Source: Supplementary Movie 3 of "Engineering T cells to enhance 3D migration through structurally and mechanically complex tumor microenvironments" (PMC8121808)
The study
The authors make elastic gels with nanoscale ridges and grooves, mimicking aligned tumour matrix, and test how surface stiffness, microtubules and contractility affect T cell shape and migration.

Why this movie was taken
It is the drug-treated counterpart of a control movie. Activated primary human CD4+ T cells sit on a stiff (50 kPa) polyacrylamide nanogroove gel coated with ICAM1, with nocodazole (a microtubule-destabilising drug; 10 µM in the methods). The right panel shows cells in transmitted light (the methods state differential interference contrast, x20). The left panel shows a fine vertical line pattern, probably the fluorescently tagged nanotexture of the same field; the file does not say so. The supplement instead describes low- and higher-magnification views, which the first and last frames do not clearly match. The printed clock runs from 00:00:00 to 01:17:20, read as h:min:s, about 20 s per frame. Scale bar 20 µm.

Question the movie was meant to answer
With nocodazole present, how do the T cells move relative to the groove direction, and what shapes and protrusions do they have?

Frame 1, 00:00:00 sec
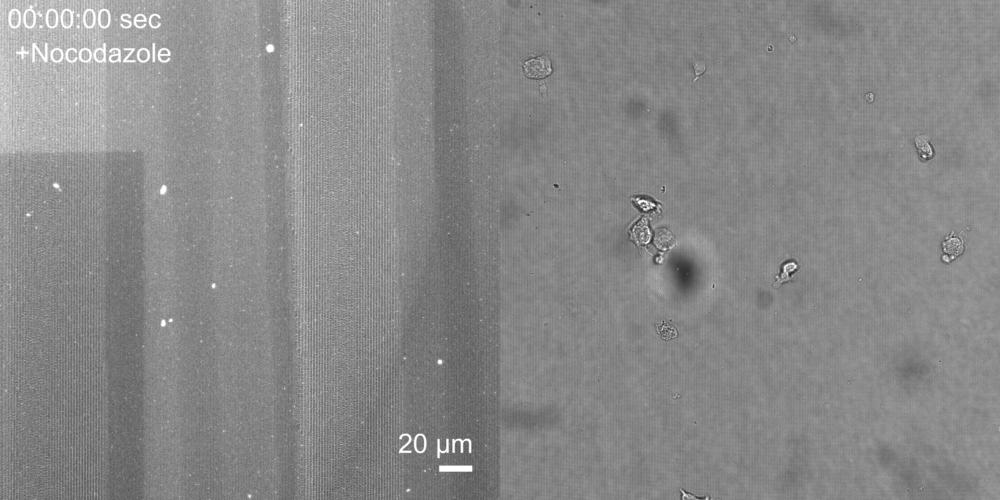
These activated human CD4+ T cells crawl on ICAM1, which their integrin LFA-1 grips, while actin polymerisation pushes the front and actomyosin contraction pulls in the rear. Ridges and grooves can bias this machinery along one axis, a response called contact guidance. The fine parallel lines mark that axis: lines of the same direction and spacing, about 1.7 µm, run faintly under the cells themselves. Microtubules normally help organise polarity and hold contractility down, partly by sequestering the RhoA activator GEF-H1. In other work, nocodazole raised RhoA activity in T cells on ICAM1, made uropods transient, and favoured blebbing and frequent turning without slowing the cells (PMC2808253). The experiment asks whether cells with destabilised microtubules still follow the grooves, and with what shapes and protrusions.

At the start the cells are sparse and varied in shape, without a shared orientation. Several are compact and roughly round, about 10–17 µm across; one carries a rounded lobe at its edge, possibly a bleb, plus thin projections on the opposite side. Another is elongated obliquely to the grooves, while a broad cell has a narrow process running roughly along them, perhaps a trailing tail. A few cells touch in a small cluster, where contact may affect their shape. One frame cannot show direction of travel, separate fronts from rears, or attribute these shapes to the drug.

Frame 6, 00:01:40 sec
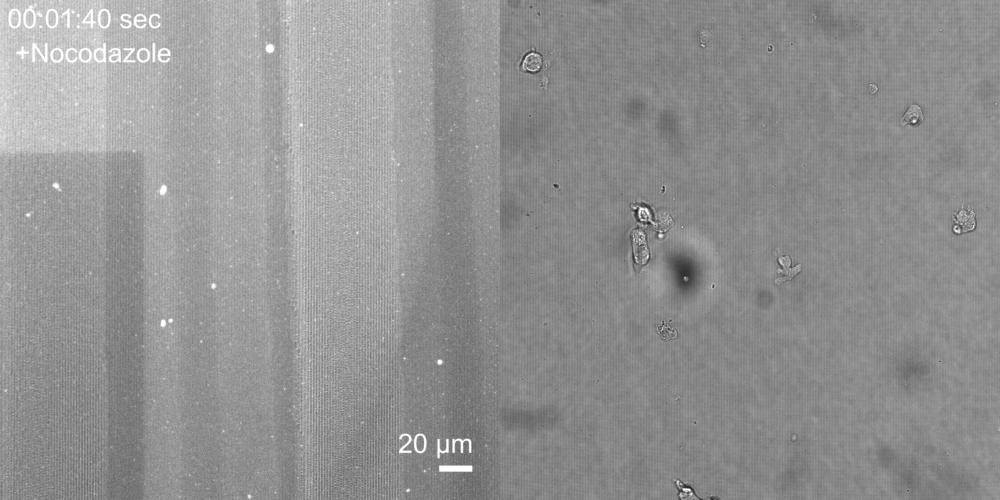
The T cells can still polarise and crawl quickly with nocodazole present, so actin-driven protrusion and myosin-driven rear retraction evidently remain coupled in some of them. Two separate cells on the right travel about 17–20 µm in 100 s (roughly 10–12 µm/min), mainly along the presumed groove axis with some sideways drift. One leads with a broad front and keeps a compact, bright spot behind. The other carries its rounded lobe at the rear throughout, so my earlier suggestion of a bleb is less likely than a uropod or attached material.

In the cluster, one cell elongates along the grooves and shifts one way while its rounder neighbour moves the opposite way, as expected if grooves bias axis rather than direction. Crowding could also contribute.

The central cell instead rounds, becomes star-shaped, then spreads several lobes with almost no net travel; probably its protrusions compete without one stable front. Another cell stays put. Without the control, none of this variability can be assigned to nocodazole.

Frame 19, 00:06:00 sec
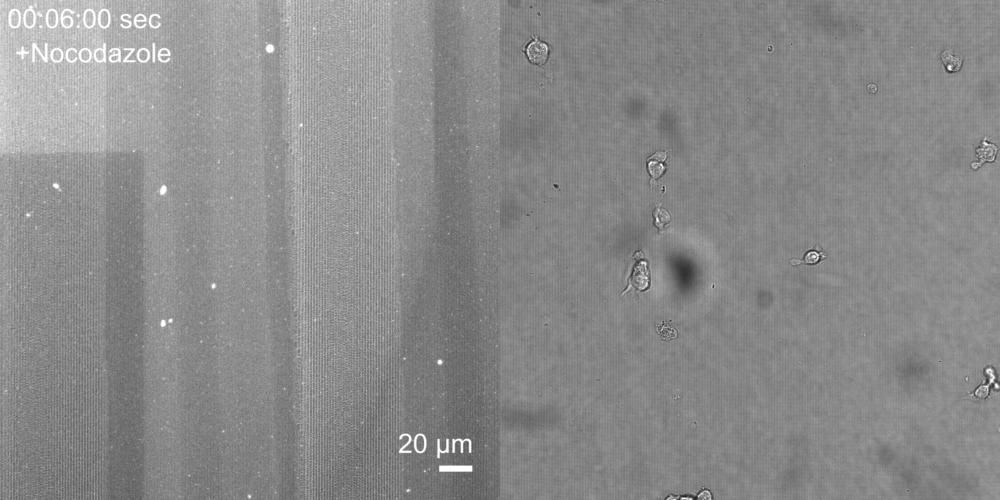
The T cells keep crawling with nocodazole present, and several still follow the presumed groove axis, so guidance persists in these cells. The cluster opens along it: one cell travels about 35 µm with almost no sideways drift (about 8 µm/min), the elongated cell moves about 16 µm the opposite way, and the third swings between them. Because they continue after separating, crowding alone is a weaker explanation.

Guidance is loose, though. One right-hand cell pauses, then travels about 35 µm in three minutes, some 30° off the grooves. Its neighbour stays closer to the axis, and its rear lobe now trails on a short stalk, which supports a uropod-like tail.

The central cell resolves its competing lobes into a compact body with a thin tail and moves about 15 µm, mainly across the grooves. Probably contractility helped one front win, but myosin is not visible here. The granular cell that never moves may be unhealthy or simply non-motile.

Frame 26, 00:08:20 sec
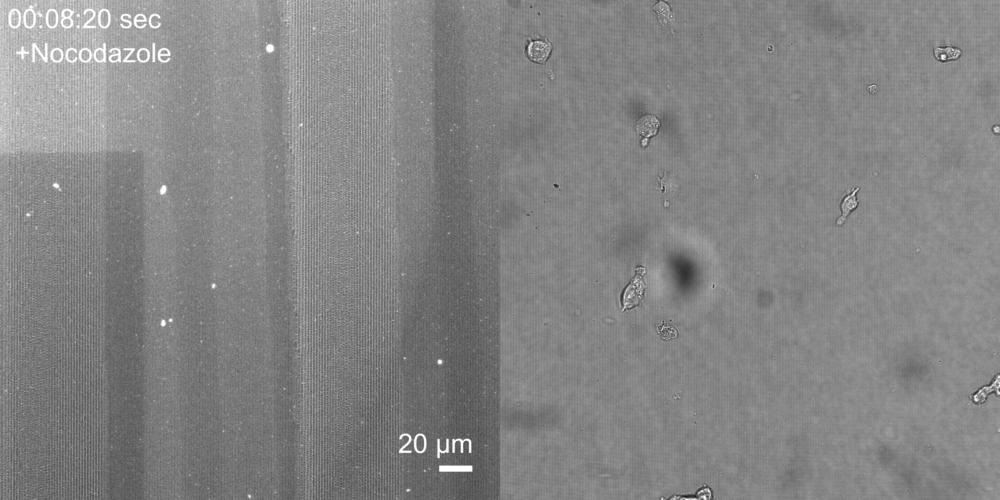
The T cells alternate between compact and elongated shapes as they travel, suggesting repeated cycles of front extension and rear retraction despite nocodazole. The central cell shows this best: its tail swings from across the grooves to behind its new heading. It then travels about 39 µm in 140 s (roughly 17 µm/min), stretching, rounding up and stretching again. Its path lies about 40° off the presumed groove axis: the heading has turned away from crosswise but has not settled on the grooves, so they bias this cell only weakly.

In the dispersing cluster, the leading cell covers about 25 µm, mostly along the axis, ending with a broad front and a knobbed, uropod-like tail. The elongated cell creeps about 11 µm the opposite way, its body filling out toward its thin process, which makes that process a leading protrusion rather than a tail. Between them, the third cell fades, probably because it flattens: it stays visible as a thin body with a small knob.

The cell with the bright spot barely advances and elongates across the grooves, so alignment is not universal.

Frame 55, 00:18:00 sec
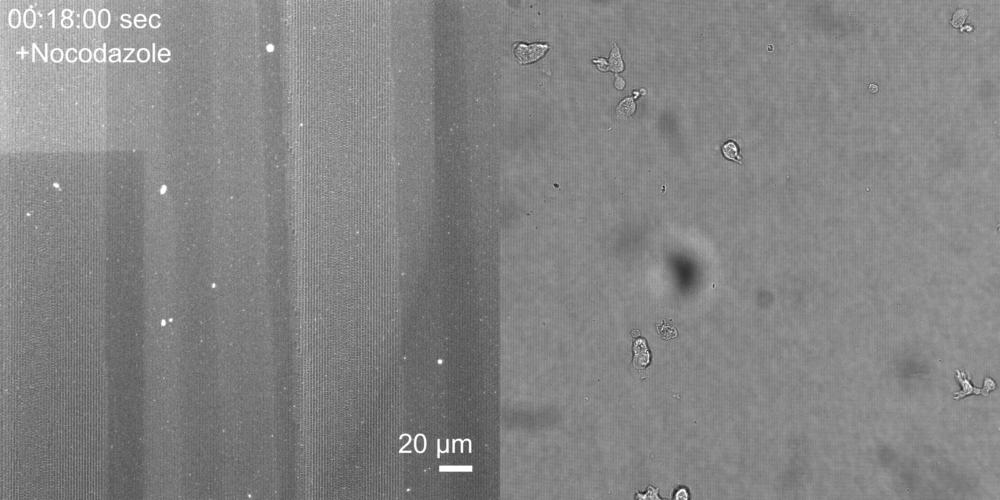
The T cells keep a working front–rear polarity for minutes with nocodazole present, but the grooves steer them loosely. The formerly central cell covers about 130 µm (roughly 14 µm/min), first at about 45° to the presumed groove axis. After becoming multi-lobed it runs almost parallel to the axis, probably as one protrusion becomes dominant.

In the upper group, the cell with the knobbed tail makes about 45 µm of net headway, sliding crosswise partway. A second cell enters trailing a pair of knobs and passes close by in the opposite direction, covering about 60 µm within some 20° of the axis, so direction along it stays open. This second cell forks its front into two prongs for several minutes and then resolves to one, without losing the knobs behind. The elongated cell of the old cluster also advances about 37 µm along the axis. The faded third cell, however, moves mainly across the grooves, then slows and becomes compact and high-contrast again, making earlier flattening plausible.

The bright-spot cell abandons its crosswise posture and leaves along the axis. At the edge, a cell that hardly moves splays finger-like projections, possibly unproductive fronts or retraction fibres. A round cell merely broadens across the grooves, so shape change need not produce travel.

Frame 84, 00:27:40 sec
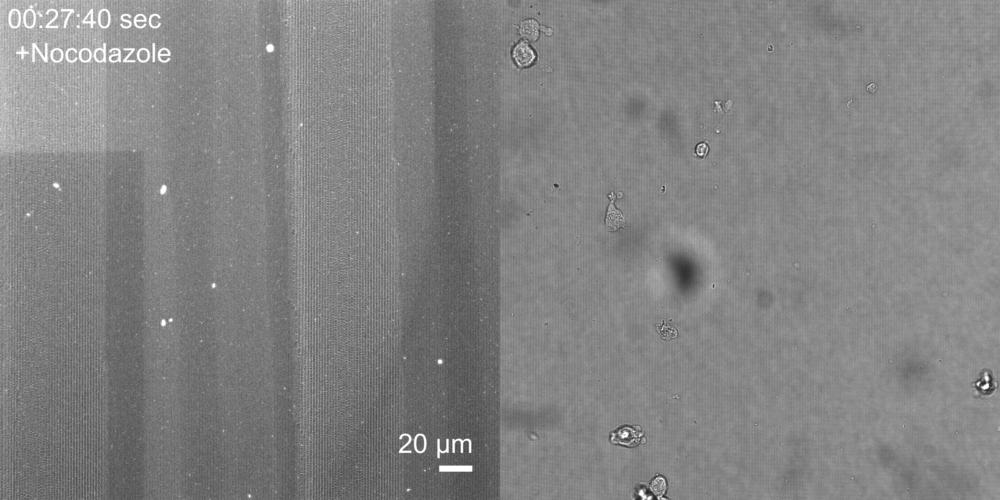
The T cells now show three outcomes of front–rear control: one front kept, two fronts pulling a cell apart, and polarity lost to blebbing. An isolated compact cell spreads into a crescent across the grooves, then stretches into two bodies joined by a thin strand. Their ends turn to pull along the grooves, and by 26:00 they span about 50 µm. It ends as a small round body, with a bead and faint remnants where the other end lay. Opposing protrusions probably competed until the link thinned or broke; in nocodazole-treated dendritic cells such competition can rupture the cell (PMC7265309). Division is less likely, since nocodazole disrupts spindles.

The lower cell first follows the axis with a knob behind. By about 24:00 the knob merges into the rounding body, and from 25:40 smooth, clear lobes swell and shift around its edge, as expected of contractility-driven blebs. It then barely travels.

The cell with paired knobs, which I call the knobbed-tail cell from here, keeps them at the rear over about 65 µm along the axis, pausing compactly before surging at roughly 10 µm/min. The other knobbed cell runs along the grooves, then crosses them until it reaches a rounded neighbour. The splayed edge cell draws in its fingers and compacts.

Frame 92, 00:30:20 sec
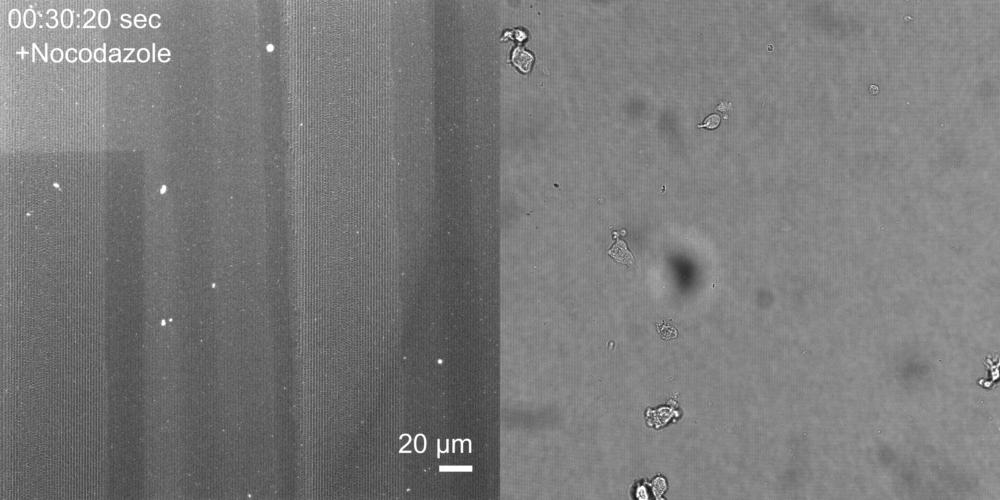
With nocodazole present, the T cells can still re-form a front and a rear, even after the splitting event I described at 27:40. The small body left behind is alive and motile. It moves about 13 µm back toward the remnants in the first minute, mainly along the presumed groove axis, then slows beside them and becomes pear-shaped with a thin process on the far side. This could be crawling or recoil along an unseen strand, so fragmentation remains a guess.

The knobbed-tail cell travels about 23 µm along the axis (roughly 8 µm/min), its knobs always behind, consistent with a persistent uropod. The lower cell now moves about 25 µm mostly across the grooves: it contracts around a rounded side lobe by 29:20, then spreads broadly toward that side. The lobe is probably a bleb or rounded protrusion becoming its front. The edge cell stretches obliquely again after compacting, while the cell touching its neighbour contracts and shifts crosswise, so guidance stays cell-dependent.

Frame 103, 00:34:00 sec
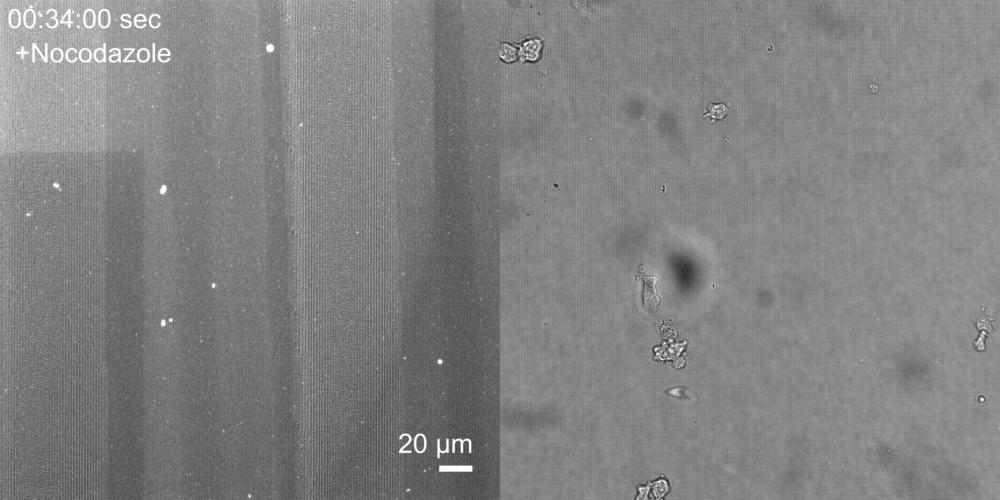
With nocodazole present, a T cell can sit still and then abruptly switch into fast polarised movement. The lower cell barely travels for about two minutes, then runs about 30 µm along the presumed groove axis in 80 s (over 20 µm/min) until it meets the granular, non-motile cell. Small rounded blebs stud its leading side while one larger, paler lobe trails. Probably blebbing became confined to one side, giving the cell a front, and that lobe may be a uropod.

The edge cell now advances about 22 µm along the axis, despite putting out a crosswise process partway, so its earlier immobility was temporary. The knobbed-tail cell covers about 35 µm, first obliquely, then broadening at its front and realigning with the grooves, knobs still behind.

The small post-split cell reaches the remnants by about 31:40 and stops. As it rounds up against them they shrink, and by about 34:00 they have gone. Complete fragmentation is therefore less likely than recoalescence along a hidden strand, although the body could have crawled there and taken the pieces back. The upper pair swings from end-to-end to side-by-side while touching, so contact probably constrains their guidance.

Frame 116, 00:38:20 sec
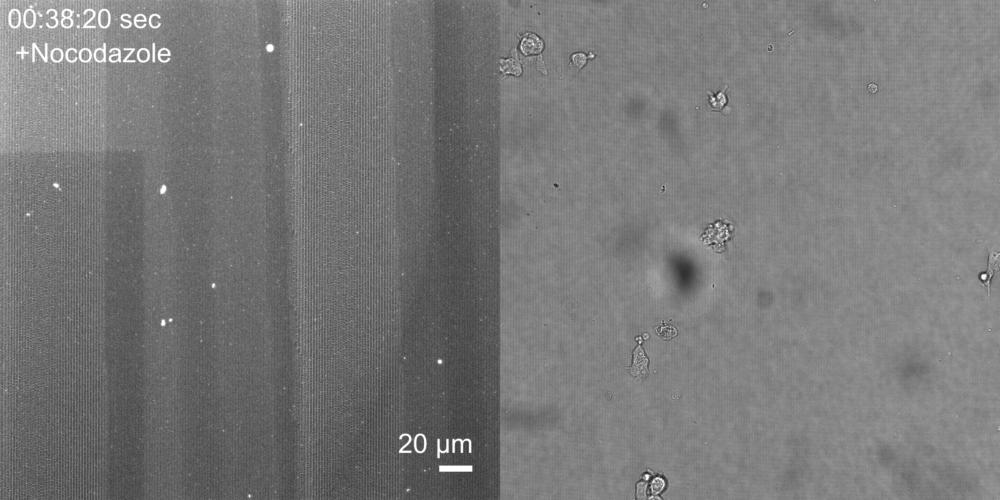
Nocodazole-treated T cells can move fast along the presumed groove axis without a streamlined shape. The lumpy lower cell slides around the granular cell, which stays put, at about 12 µm/min. From 36:00 it accelerates to roughly 23 µm/min, covering about 75 µm in all at some 20° to the axis. Small blebs keep changing over its body, and it has no broad front, but one paler lobe stays on the rear side. That fits bleb-rich, contractile amoeboid movement and argues against free rolling, which would carry the lobe round. However, small particles near the surface also drift this way, at about 7–14 µm/min, so weak attachment with passive sliding could add to its speed.

The knobbed-tail cell travels about 40 µm the opposite way, against that drift and closely along the axis, with its knobs always behind, so it must be crawling. The edge cell moves about 35 µm along the axis, compacting near 37:00 and then stretching again along the grooves.

Alignment does not guarantee persistence: a newcomer enters elongated along the grooves, then rounds up, stalls and extends a knob crosswise. The small post-split cell changes shape but barely travels, so its front probably remains unstable.

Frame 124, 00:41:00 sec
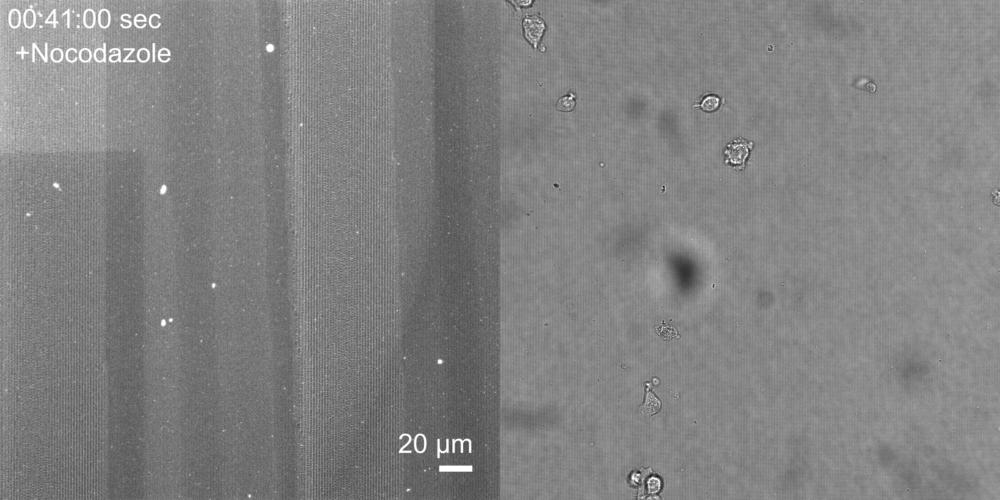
With nocodazole present, the T cells again pair fast travel with unstable shape. The lumpy lower cell goes about 50 µm mostly along the presumed groove axis, speeding from roughly 13 to 23 µm/min. Its blebs keep changing and no single broad front lasts, but the paler lobe stays behind, so the cell is polarised at least at its rear. Bleb-driven crawling remains likely; drift of the medium runs the same way and may carry it along.

The small post-split cell replays its earlier tug-of-war: it stretches to about 20 µm across the grooves, then shortens into a compact body with short processes on both sides, barely travelling. This time contraction probably reels in the ends before the body splits.

The newcomer's stall was temporary. It swings its knob behind and travels about 26 µm, mostly along the axis. The knobbed-tail cell covers a similar distance. In the upper pair, one cell slides past its neighbour along the axis for nearly 40 µm, while the neighbour tapers along the grooves; contact therefore slows neither permanently. The granular cell stays put.

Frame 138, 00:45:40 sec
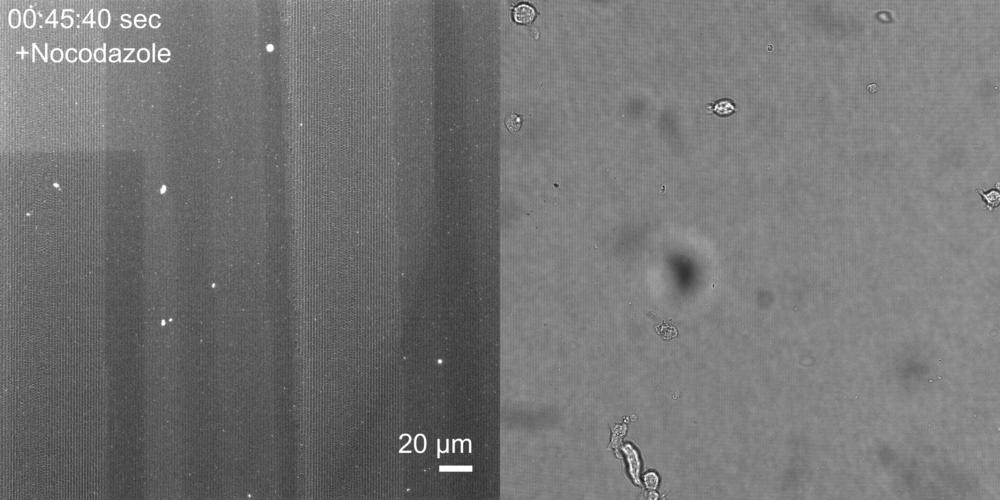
Polarity in the nocodazole-treated T cells remains switchable, and only some cells follow the grooves. The lumpy cell skirts the small post-split cell without stopping, covering about 95 µm in 4 min (over 20 µm/min) at roughly 20° to the presumed groove axis until it reaches the field edge. It runs parallel to the small drifting particles but about twice as fast, its paler lobe still behind. The lobe's fixed position argues against rolling; the straight course alone does not, since a slow stream would also give one.

The post-split cell shifts only about 8 µm. It becomes pear-shaped, then spindle-shaped across the grooves with a process at each end, then compact again, as expected if opposing protrusions still compete and contraction keeps reeling them in.

In a touching pair below, one compact cell stretches first crosswise, then into a smooth body about 27 µm long and nearly groove-aligned, reaching the knobbed-tail cell. The latter has moved obliquely and slowed before they meet, so contact probably did not start the slowdown. The newcomer, still trailing its knob, travels about 34 µm, mostly across the grooves: a stable rear evidently does not ensure guidance.

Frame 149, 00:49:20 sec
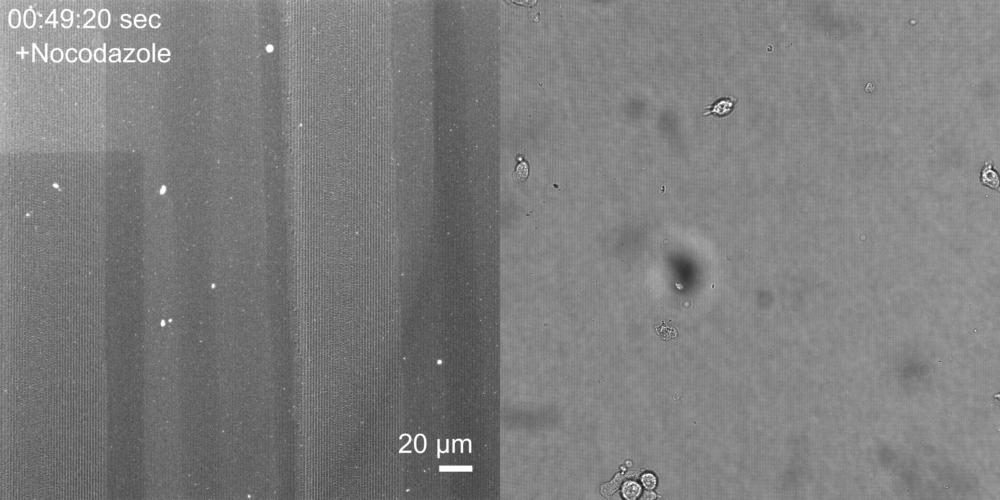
The nocodazole-treated T cells keep switching between stretched and rounded states, and close contact does not prevent movement along the presumed groove axis. The smooth, groove-aligned cell shortens from about 47:00 and is a lumpy, then round body beside two rounded neighbours by 48:00. Contractility probably pulled in its rear, with contact perhaps limiting further protrusion. The knobbed-tail cell's slowdown was temporary: it slips past, knobs still behind and advanced about 28 µm along the axis, and ends thin and spread against the rounded cell.

The newcomer that crossed the grooves, now near the field edge, turns and stretches along them, broadens at its front and travels about 30 µm within some 20° of the axis. The same knob stays behind it through the turn, so its heading can change while its rear persists.

The post-split cell again rounds, stretches obliquely and compacts, ending with thin processes but almost no net travel, as expected if it still lacks one stable front. The granular cell stays put.

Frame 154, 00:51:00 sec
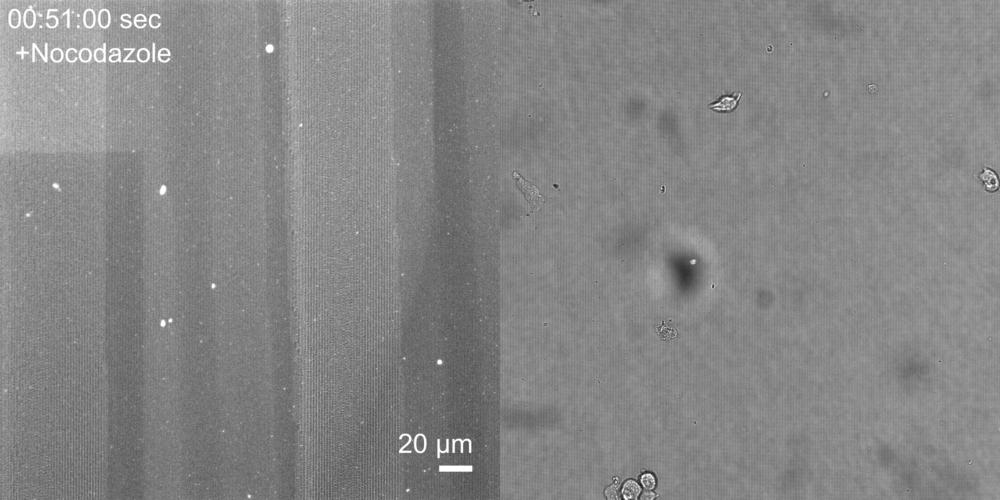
The nocodazole-treated T cells still spread and reel in protrusions, but a new front does not always follow the grooves. The small cell near the field edge with a knob at one end rounds up by about 50:00, then flattens from 50:40 into a thin body nearly 30 µm long, roughly 35–40° off the presumed groove axis. Its broad end points away from the former knob side and its other end narrows, so probably one actin-driven front opened while the rear stayed attached. This makes its earlier near-parallel run look temporary.

The post-split cell again becomes a spindle about 20 µm long, mainly across the grooves with a process at each end, and barely travels, which fits opposing fronts still holding each other in check. At the opposite edge, a cell tapers along the grooves and then compacts again, probably by contraction.

Below, the knobbed-tail cell draws its tail in past the rounded neighbours, shifting about 10 µm along the axis, while they hold position. The granular cell remains inert.

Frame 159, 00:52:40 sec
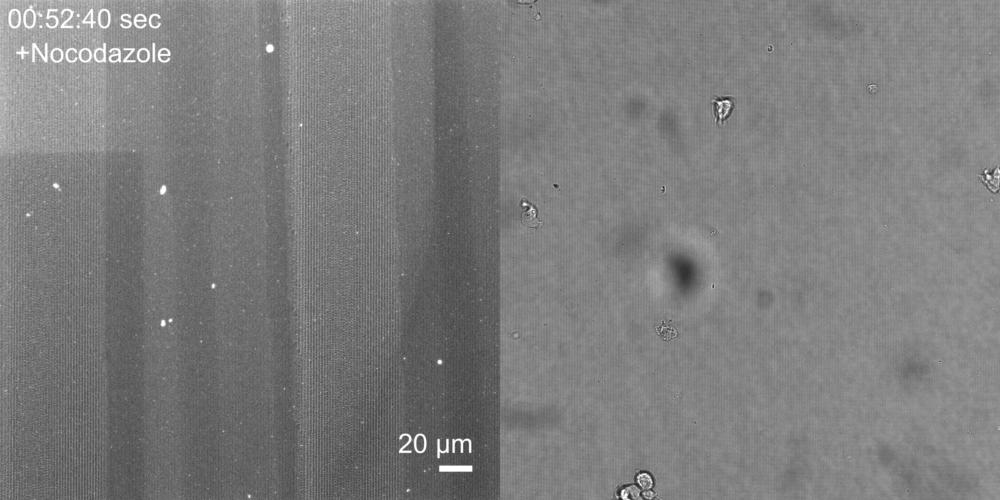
The nocodazole-treated T cells reel in their stretched shapes, and the post-split cell's protrusions now turn partly toward the presumed groove axis. Its crosswise spindle shortens by 51:20 and is nearly round by 51:40. By 52:00 it puts a process out along the grooves while still holding a crosswise edge, then becomes a shield-shaped body tapering along the axis. It shifts only about 4–5 µm, so this is a change of protrusion site, not yet a run. Probably contraction cleared the opposing fronts and let a new one form.

The thin cell near the field edge draws its narrow end toward its broad end, going from nearly 30 µm long to a compact, hooked body. Its centre advances about 12 µm, mostly along the grooves, which supports a held rear finally releasing, although its stretched body lay oblique to them.

The cell at the opposite edge extends a pointed crosswise process. The knobbed-tail cell slips out of view past its rounded neighbours, which barely move, and the granular cell remains inert.

